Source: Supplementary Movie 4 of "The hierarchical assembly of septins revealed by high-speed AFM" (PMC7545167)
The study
The authors use HS-AFM to image purified budding yeast (Saccharomyces cerevisiae) septins, made in E. coli, on flat supports in buffer, and vary salt, pH and protein amount. Septins are GTP-binding cytoskeletal proteins. The basic unit is a rod of eight subunits, about 32 nm long; earlier work showed that rods can join into filaments.

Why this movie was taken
It is one of a set of time-lapse recordings of septins on mica under different buffer conditions. The text cites it for pH 5.8 and 600 mM KCl; septin was added to the fluid cell during imaging, to 60 nM. There are no cells, membrane or fluorescent markers. It is a single-panel topography image, in which brighter colour normally means higher; the colour scale is not given. The printed clock, apparently min:s, runs from 00:00 to 11:05, about 5 s per frame. No scale bar is visible in the frames supplied.

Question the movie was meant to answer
What happens on the mica surface over time after septins are added in this buffer, and how fast?

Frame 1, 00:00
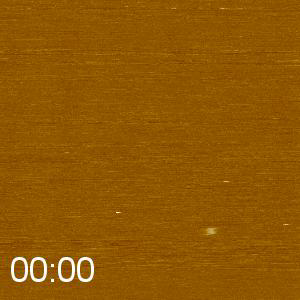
The system is a purified cytoskeletal protein meeting a charged mineral surface. In yeast, septins bind the plasma membrane at the bud neck and build a collar that acts as a scaffold and diffusion barrier. Their building block is a palindromic rod, known from other work as two copies each of Cdc11 (or Shs1), Cdc12, Cdc3 and Cdc10, with Cdc10 in the centre. Rods join end to end into filaments, which can pair or bundle. In solution, high salt generally weakens the end-to-end contacts and keeps rods separate, so at 600 mM KCl septins probably arrive mainly as single octamers. Mica, negatively charged, stands in crudely for the membrane. Salt should screen attraction to it, whereas pH 5.8 makes the proteins less negative and may favour binding. The experiment asks whether rods still adsorb, and whether confinement on a surface lets them assemble.

At 00:00 the mica is essentially bare: the close-up shows only scan-line noise, with no rods, filaments or layer. One compact raised particle could be a small septin cluster or a contaminant. A few one-line blips may be molecules touching down briefly, or tip noise. The frame does not reveal whether septin has been added yet, but stable adsorption has not begun.

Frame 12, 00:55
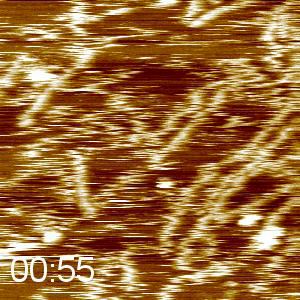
Septins are now binding the mica and, within a minute, appear there as filaments despite 600 mM KCl, which normally keeps the rods apart in solution. In other work, PIP2-containing lipid monolayers likewise let yeast rods form paired filaments at high salt (PMC8656427). Streaks broken across scan lines show already at 00:05 that protein has reached the surface but moves or detaches faster than the tip can trace it. Elongated bodies appear by 20–30 s, still ragged and changing between frames. Build-up comes in two steps, at 00:30–00:35 and 00:45–00:55, with a pause between. It also starts on one side: at 00:25 tall material fills about 17% of one edge third and about 4–5% of the other two, which catch up by 00:55. Strands already down may steady or capture newcomers, though uneven supply would look the same.

Confinement probably raises the local rod concentration and limits rotation, so weak end-to-end contacts can hold; each added rod also gives the filament more contacts with mica, steadying it. Neighbouring strands may align by lateral pairing or simply by packing. Individual rods are not resolved joining, so short filaments landing from solution remain possible. Persistent streaking between strands suggests much of the protein is still loosely held, while the tallest lumps may be aggregates or stacked septins.

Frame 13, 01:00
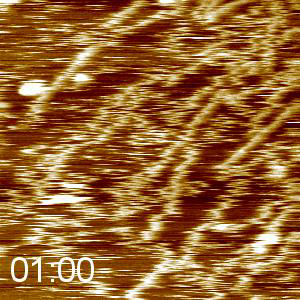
The septin filaments are on the mica but not anchored to it: within a single 5 s frame the network rearranges while total coverage changes little. The isolated strand that stood at a steep angle to its neighbours is gone, and the paired strands beside the tallest lump have given way to differently placed, kinked ones with bare mica between them. That lump stays nearly in place while other lumps shift or vanish, so drift of the whole field cannot explain the change.

At 600 mM KCl, screened charge probably leaves each filament held by weak, short-lived contacts, letting it slide, swing or detach and be replaced; tip pushing may contribute. The steadying by extra contacts that I proposed earlier is therefore not yet evident. More strands now share one oblique direction, perhaps because crowded, stiff filaments pack best side by side, although one frame cannot establish a trend. Such mobility could let filaments correct their alignment before locking in.

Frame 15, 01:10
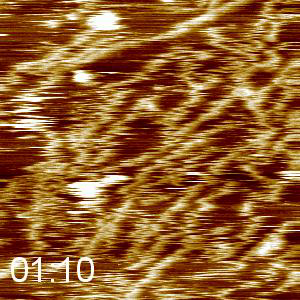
The septins are settling further into a shared direction, while individual filaments still exchange or move within seconds. At 01:05 there is no clear gain, and wide bare patches and a few steep strands remain. By 01:10 several roughly parallel, oblique strands run through the middle of the field with narrow gaps between them, which strengthens the alignment trend I could only suggest before. Steep filaments have not been cleared, however: some still cross oblique ones near one corner, and a ragged steep band has appeared beside the largest lump, toward the near edge.

Probably, as space fills, aligned filaments fit best and may be held by side contacts, while a steep one can last where its own neighbours share its direction. One long strand now crosses most of the upper field and forks at one end, as expected if two filaments pair and then splay, though simple overlap would look similar. Order is still incomplete: strands meet around small bare pockets, and streaking persists. Long, continuous strands at 600 mM KCl suggest that end-to-end contacts hold on the surface even while its grip stays weak.

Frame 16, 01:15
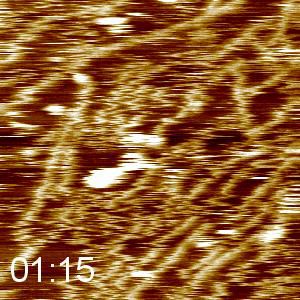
The septin layer is still reorganising rather than locking in, with no clear gain in coverage over these 5 s. The aligned strands through the middle have broken up into a finely streaked patch, while several roughly parallel, narrowly spaced strands now stand out in the lower part of the field. The ragged steep band of 01:10 has sharpened into a distinct strand down the same side, and another steep one stands near the opposite side. A second orientation is therefore holding its ground, and alignment is still local and reversible.

The long upper strand keeps much of its course, though one end has changed and the fork is no longer clear. Its persistence suggests that some filaments, perhaps paired ones, are held better than their neighbours, whose weak contacts at high salt probably keep breaking and reforming. The largest lump now extends along the oblique direction beside a newly visible tall one; these may be stacked septins or shifting aggregates, and tip pushing remains possible.

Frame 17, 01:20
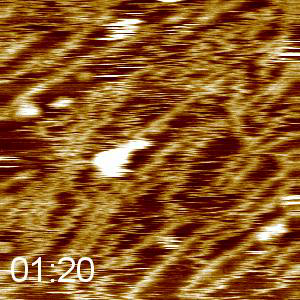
The septin filaments are regaining a shared direction, now over more of the mica. The steep strand down one side has given way to a broad, finely textured patch with short oblique strands, and several bare pockets have narrowed, suggesting a modest gain in coverage. In the lower field the parallel strands now run longer and straighter, as expected if filaments join end to end or if loosely held stretches settle enough for the tip to trace them; a single frame cannot separate these.

Crowding probably favours filaments that fit alongside their neighbours, but the junction where strands meet at different angles persists, so order remains incomplete. The long upper strand is now fainter and broken, which weakens my 01:15 idea that it was held better than its neighbours. The largest lump has changed shape and shifted while another tall one nearly kept its place, so it is moving or exchanging material, perhaps pushed by the tip, and may have merged with the lump beside it.

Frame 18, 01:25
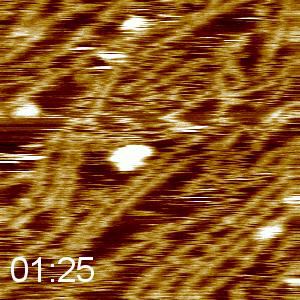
The septin filaments are gathering into longer parallel groups, so order is spreading, although filaments still move within 5 s. Just below the largest lump, two or more closely spaced strands now run straight across much of the field, beside an elongated bare strip. The oblique strand that met the lump at 01:20 has gone, leaving a short, bright kink farther along its path. The junction where strands met at different angles has largely given way to oblique strands.

Bare strips persist between the groups, so this looks more like rearrangement than a clear gain in coverage. Side contacts may be holding neighbours together, since crowding alone should spread filaments more evenly; uneven landing could also leave gaps. Steeper strands remain to one side, so at least two orientations still coexist.

The largest lump has lost its extension and become compact while several other lumps stayed nearly in place, which favours loosely attached material being shed or pushed by the tip over drift of the whole field.

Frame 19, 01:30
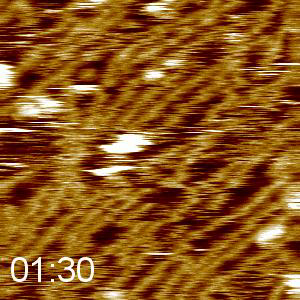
The septins have filled much of the remaining bare mica and now form a more even, nearly continuous layer of closely spaced oblique strands, the clearest gain in coverage since 01:10. The pocket beside the left-hand lump is mostly occupied, the long strip below the largest lump is reduced to short gaps, and the kinked strand in the middle has given way to parallel ones.

New protein probably keeps landing and fits most easily into gaps lined by aligned neighbours, though loosely held filaments spreading sideways could also close them. This more even spacing weakens my 01:25 argument that side contacts were gathering strands into groups; crowding explains it at least as well.

Filling is not uniform: one streaked patch at the left edge stays low, perhaps because protein there is still too mobile to trace. The largest lump now appears as a flattened body with a separate sliver below it, consistent with shedding or tip disturbance, while the lump at lower right has barely moved.

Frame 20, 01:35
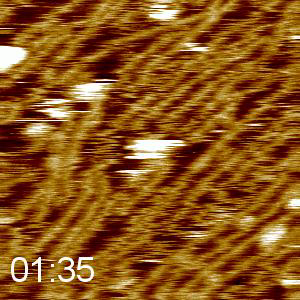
The septins are turning the layer they filled by 01:30 into longer, more regular rows, with more gain in order than in coverage. Strands broken at 01:30 now run across the upper and right-hand field at fairly even spacing, and one long strand extends from beside the largest lump toward the upper right. Filaments are probably joining end to end or settling between aligned neighbours; steadier filaments would also trace as longer.

The shared direction bends across the field: rows are steeper at lower left than at right. This resembles packed, slightly flexible rods, in which each filament follows its neighbours and direction changes gradually.

Order is poorest around the left-hand lumps, where a steep band cuts across the oblique rows and the low patch beside it is only partly filled. Lumps may obstruct packing there, or gather where it is loose. The left-hand and largest lumps have shifted and broken up while the lower-right one stayed nearly in place, so attachment still varies greatly.

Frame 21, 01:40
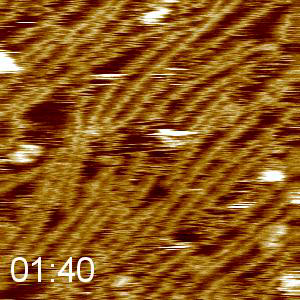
The septin filaments are settling into a lattice-like layer: rows across the upper and right-hand field are now continuous, sharply traced and evenly spaced, while coverage has hardly risen. Filaments that shifted during a scan would look ragged, so clearer rows suggest that each is now better confined by its neighbours, probably with some gaps in the strands sealed by end-to-end joining. Even spacing fits crowding or mutual repulsion, though weak side contacts could also set it.

The left-hand lumps have largely left their places, exposing a rounded bare pocket. Beside it, oblique rows now run through the spot where the upper lump sat, then steepen and converge on the steep band. This supports the idea that lumps obstruct packing, although the tip may have swept material away. Filaments bend around the pocket rather than crossing it, so the two orientations are partly joined by curvature.

The central lump has shrunk and shifted. The lower-right one looks fainter but has not left its place, so it remains the best-held material in view; one dim scan cannot show that it is coming loose.

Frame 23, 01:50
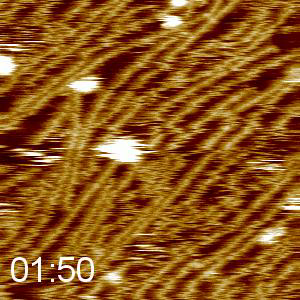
The septin filaments are extending their ordered rows into the lower left and around the pocket, with little net gain in coverage. A pair of long oblique strands now passes above the pocket, which has changed shape and holds a short strand in the shared direction. I read filaments as bending around it at 01:40, but that boundary was temporary. Material was only streaking through the pocket at 01:45, so filaments probably wander in before aligned neighbours hold them, though direct landing is possible.

The steep band persists and now resolves into parallel strands, so it is a second packed orientation rather than disordered protein. Such a domain may be slow to rotate because its neighbours confine it.

The central lump became larger and compact, then moved across several rows. Strands are traced where it had been, which weakens my idea that lumps block packing; it may ride on the layer, perhaps pushed by the tip. Finely streaked patches show that mobility remains uneven.

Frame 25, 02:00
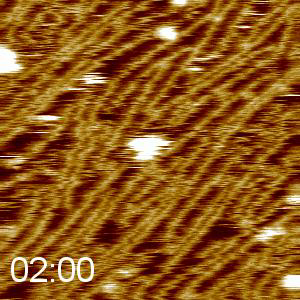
The septin filaments are extending their rows into patches that were still mobile, so the ordered layer now covers more of the field with only a modest gain in coverage. Below and to the right of the central lump, the finely streaked zone resolves into parallel oblique strands, first in part by 01:55 and more widely by 02:00. Protein was already there, so this is probably loosely held filaments becoming confined by aligned neighbours, perhaps with some end-to-end joining, more than new landing.

Bare patches toward the upper right have filled and the left-hand pocket has narrowed, but new gaps have opened between rows in the lower field. Filaments therefore still slide or detach even where they are aligned.

The steep band was sharp at 01:55 and is now blurred and broken, with oblique rows close against it. It may be starting to give way, though one frame cannot show that. The central lump held its place until 01:55, then shifted across rows, again fitting loose attachment or tip pushing.

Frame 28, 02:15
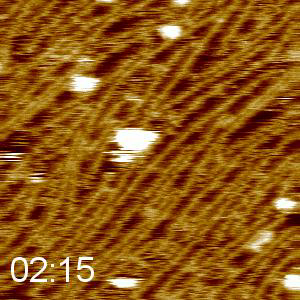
The septin filaments are packing more tightly into one dominant direction, and the competing steep domain is losing definition. The gaps that opened between rows in the lower field at 02:00 have closed, most of them by 02:05, and closely spaced oblique rows now run from beside the central lump through much of the lower field. Gaps bordered by aligned filaments probably refill quickly, because a sliding or newly landed filament fits there without having to turn.

The steep band did not simply give way after 02:00: it sharpened again into parallel strands at 02:05, broadened and faded by 02:10, and is now mottled. Its filaments may be tilting, exchanging or moving too fast to trace, so its loss is not yet certain.

A gap has opened among the upper-right rows and the left pocket still streaks, so even packed filaments remain mobile. The large left-edge lump shrank and vanished without leaving a lasting hole, which suggests loosely attached material above the layer.

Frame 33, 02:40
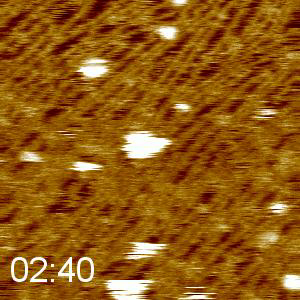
The septin layer is approaching saturation: filaments have filled most of the remaining bare mica, leaving finer, closer rows with shallow, short gaps. The wide upper-right gap persisted to 02:25, narrowed by 02:30 and is now mostly occupied. The left pocket also filled, while another gap opened beside it at 02:30 and largely closed within 5–10 s, so even a crowded layer still exchanges or slides filaments.

Protein probably inserts between aligned neighbours and squeezes them together. Rows therefore look less distinct than at 02:15, especially left of and below the central lump, where the steep band is no longer traceable. Its filaments may have turned or been replaced, but gaps too narrow for the tip, mobile protein or material landing on top could also hide them. Oblique rows still resolve to the right, so tip blunting alone is unlikely.

The central lump roughly holds its place, while a lump at the lower edge has enlarged and others have appeared. As bare mica runs out, septins may be clustering above the layer.

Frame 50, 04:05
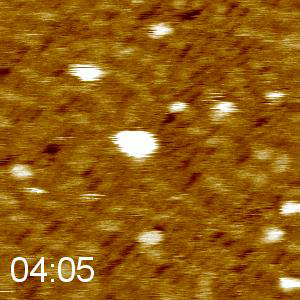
The septins have reached a nearly saturated layer, and they did so by packing their rows closer together. Long, even oblique rows still cross most of the field at 02:55, but their usual spacing is now about two thirds of that at 01:40–02:20, and by 03:10 about half. Filaments have therefore probably inserted between the earlier rows, not just refilled gaps along them. Between 03:10 and 03:35 the grooves became shallow and most rows faded, probably as the tip could no longer enter them; low, diffuse mounds suggest protein also settling on top. Rows partly returned at 03:50, mainly toward the upper right, so ordered filaments probably persist beneath; a change in tip sharpness or force could contribute to the fading.

The steep domain had not been lost, as I suggested at 02:40: its strands resolved again at lower left at 02:55 and 03:10, before the general loss of contrast.

Small gaps still open, move and close, but exchange has slowed: 40 s was enough to erase the surface pattern at 01:40–02:10, whereas much of it now survives that long. The lower-edge lump was gone by 02:45, while the central and upper-left lumps largely kept their places, perhaps better held because the packed layer beneath has stiffened.

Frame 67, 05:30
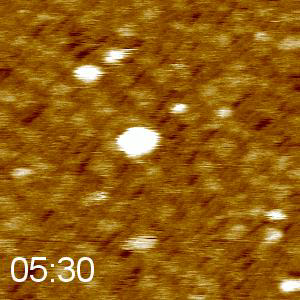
The septin layer has stayed at a plateau for these 85 s, with no clear net gain in coverage, and its members are now much better held. Before 02:10 the surface pattern was unrecognisable after 40 s; now rows, gaps and mounds largely match between scans that far apart. Crowding has probably caged the filaments, leaving only local exchange: short oblique gaps open and close, and several parallel grooves resolve to the right of the central lump around 05:00, then fade again by 05:30, as filaments shift or as the tip's ability to enter the gaps varies.

Low, diffuse mounds cover the layer and mostly keep their places over a minute, so they are either held well or are thicker spots of the layer itself. They do not merge into a second sheet, perhaps because high salt weakens stacking while bare mica no longer offers sites.

Among the taller lumps, the central and upper-left ones keep their places, but smaller ones roam: one apparently moves beside the upper-left lump by 04:35 and stays, while another approaches a small neighbour, then retreats and shrinks. My 04:05 idea that a stiffened layer holds lumps better is thus too general; contact number may matter more, with tip pushing still possible.

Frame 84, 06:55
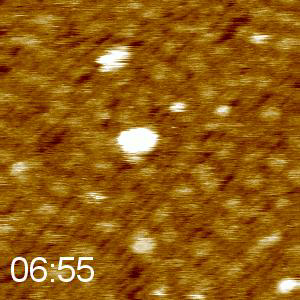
The septin layer remains at its plateau and is at its most settled: its surface pattern changes less over 40 s than at any earlier stage. The oblique rows that now show faintly are the fine ones, about half as far apart as those of 01:40–02:20, so the dense packing has held. A gap among the upper-right rows opened by 05:50 and is still present, unlike the gaps that closed within seconds earlier. Refilling there may be limited by jammed neighbours or scarcer free septin.

Material above the layer still joins and detaches. The upper-left lump and its smaller neighbour became one ragged body by 05:45 and still occupy a single site between their former positions. They may have fused or stuck loosely, perhaps pushed together by the tip. The upper-left lump was thus less firmly held than its long stay had suggested.

Of two lumps near the right edge, the upper shrank to a scan-line streak at 06:25 and was gone by 06:30, leaving no obvious hole: it probably detached from above the layer. The lower one drew out along the row direction, perhaps as septins aligned with the filaments beneath. The central lump briefly grew a ragged tail at 06:10 but kept its place.

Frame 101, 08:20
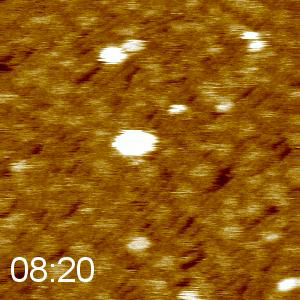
The septin layer remains at its plateau, while its fine rows become easier to read, most clearly around 07:45–08:05 before they weaken again. These rows lie about half as far apart as those of 01:40–02:20, so this is not the earlier array showing through a cover but a denser one, formed as filaments filled the old grooves.

Defects in it open and heal. Below and to the right of the central lump, a groove along the rows lengthens from 07:45, is long and clear at 08:00–08:05, and has shortened to a compact pocket by 08:10, which is still there at 08:20. That is what a missing filament stretch would look like, partly refilled by rods inserting or neighbours sliding lengthwise. A gap beside the upper-left lump persists, and the long-lived upper-right one has closed. Loss and refilling could be in balance, but sliding alone would look similar.

The upper-left body stretches along the rows and repeatedly shows two lobes, ending as two touching lumps, so loose sticking now explains it better than the fusion I allowed at 06:55. The lump drawn out near the right edge has shrunk to a small spot, so that alignment was transient. A second lump appears beside the upper-right one at 08:20, by splitting or arrival.

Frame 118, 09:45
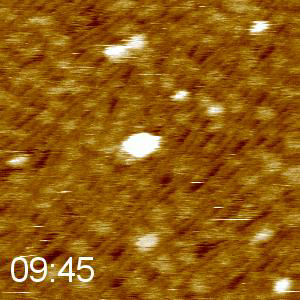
The septin layer stays near its plateau, and its fine, closely spaced oblique rows have become readable again across much of the field. They spread from 08:50 and remain clear to the right of the central lump at 09:45, at the same close spacing as around 08:00, which supports a dense and largely intact filament array. Some diffuse cover may have detached, or filaments may have straightened slightly, though a sharper tip could also deepen the grooves.

Exchange goes on at single places. The compact pocket below and to the right of the central lump has shrunk to a thin groove along the rows, probably as neighbouring filaments slid or rods inserted, and two dark gaps toward the lower left at 09:40 were closed by 09:45. Most of the pattern nevertheless survives from one scan to the next.

The upper-right pair was almost gone at 08:35, and one lump reappeared nearby by 08:50 and stayed, by rebinding or new arrival. The central lump shifted slightly and lost about a quarter of its footprint between 09:05 and 09:15, while the upper-left pair remains in contact but is now ragged, so attachment of these taller lumps is still weak. Brief one-line streaks at 09:45 may be loose protein or tip noise.

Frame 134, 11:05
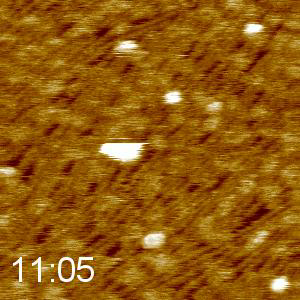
The septin layer ends the movie at its plateau, with fine rows as distinct as at any earlier time while single gaps still open and refill. Below and to the left of the central lump, a groove along the rows appears by 10:20, lengthens by 10:40, shrinks to a compact pocket by 10:50 and is filled by 11:05, when another has opened at lower right. A filament stretch was probably lost or slid away, and neighbours or new rods then closed the space. About half a minute of healing contrasts with the few seconds taken before the layer was packed.

Above the layer, one of the upper-left pair was gone by 10:05 without leaving a lasting hole, confirming loose sticking. A lump beside the lower-right one at 10:00 had also left by 10:05, as a small mound just above it brightened, so it may have moved there. The central lump, almost fixed since about 02:40, shifted by roughly two fine rows between 10:00 and 10:15 and regrew; it is ragged at 11:00 and cut off at 11:05, so its hold has loosened or the tip is pushing it.

Overall, filaments formed within a minute, aligned over the next two, and nearly saturated the mica by about four as their row spacing halved, despite 600 mM KCl; after that they rearranged far more slowly.

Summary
Yeast septin rods stay separate in solution above about 300 mM salt but form paired filaments on PIP2-containing lipid monolayers even at high salt (PMC8656427). On mica in 600 mM KCl they also assemble, probably because the surface concentrates them and limits their rotation. Mica is bare at 00:00, loosely held protein streaks across it by 00:05, and long filaments cross much of it by 00:55, after building up first on one side. These filaments keep shifting or exchanging within 5 s, so their grip on the surface is weak. Aligned patches form and break up until about 01:20. Longer, regular oblique rows then spread between 01:35 and 02:15, beside a steeper domain traceable from about 01:10.

Gaps fill by about 02:40, and the usual spacing of the rows falls to about half its 01:40–02:20 value by 03:10, probably because filaments insert between earlier rows. Rows fade by 03:35. From about 04:05 the layer stays near a plateau, and its fine rows slowly become more distinct through the end. The pattern, erased within 40 s before 02:10, now largely survives that long; only local gaps open and refill. Lumps above it move, stick and vanish, but build no second sheet.

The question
The movie answers this clearly for the visible sequence and partly for rates and mechanism. Septins bind within 5 s of the first frame, form filaments in under a minute (00:00 against 00:55), order mainly between about 01:20 and 02:55 (01:20, 01:50), and nearly saturate the mica by about four minutes (04:05). The layer changes only locally through 11:05. Absolute rates are uncertain because the moment of addition and the scale are not shown. Heights cannot be compared, since bare mica and the packed layer have similar tones. Individual rods are not seen joining, so surface assembly is the likeliest reading, but landing of preformed short filaments remains possible.

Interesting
1. Filaments look continuous while still mobile, so end-to-end contacts may outlast contacts with mica, although in solution salt breaks the Cdc11–Cdc11 contact (PMC4653696). Moderately sure. Test with septins mutated at that interface, and check by electron microscopy or light scattering whether this buffer leaves rods single in solution.

2. Row spacing halves, and then exchange slows (compare 01:50 with the groove that opens at 10:20 and is filled by 11:05). Both are measured; caging by crowding is a guess, and a changing tip could alter how rows look. Wash out free septin at the plateau and see whether gaps still refill, and vary tip force and scan interval to measure disturbance by the tip.

3. Two packed orientations coexist, and the steep domain resolves until 03:10 before contrast fades, while oblique rows dominate. Crowding may align stiff filaments, with the mica lattice or scanning choosing the direction. Coexistence is fairly sure; the cause is a guess. Another recording of the set, with buffer and scale unknown to me, fills far more slowly with short, crossing strands, so speed and alignment are not fixed properties of septins on a surface. Rotate scan direction and mica separately, and vary septin concentration.

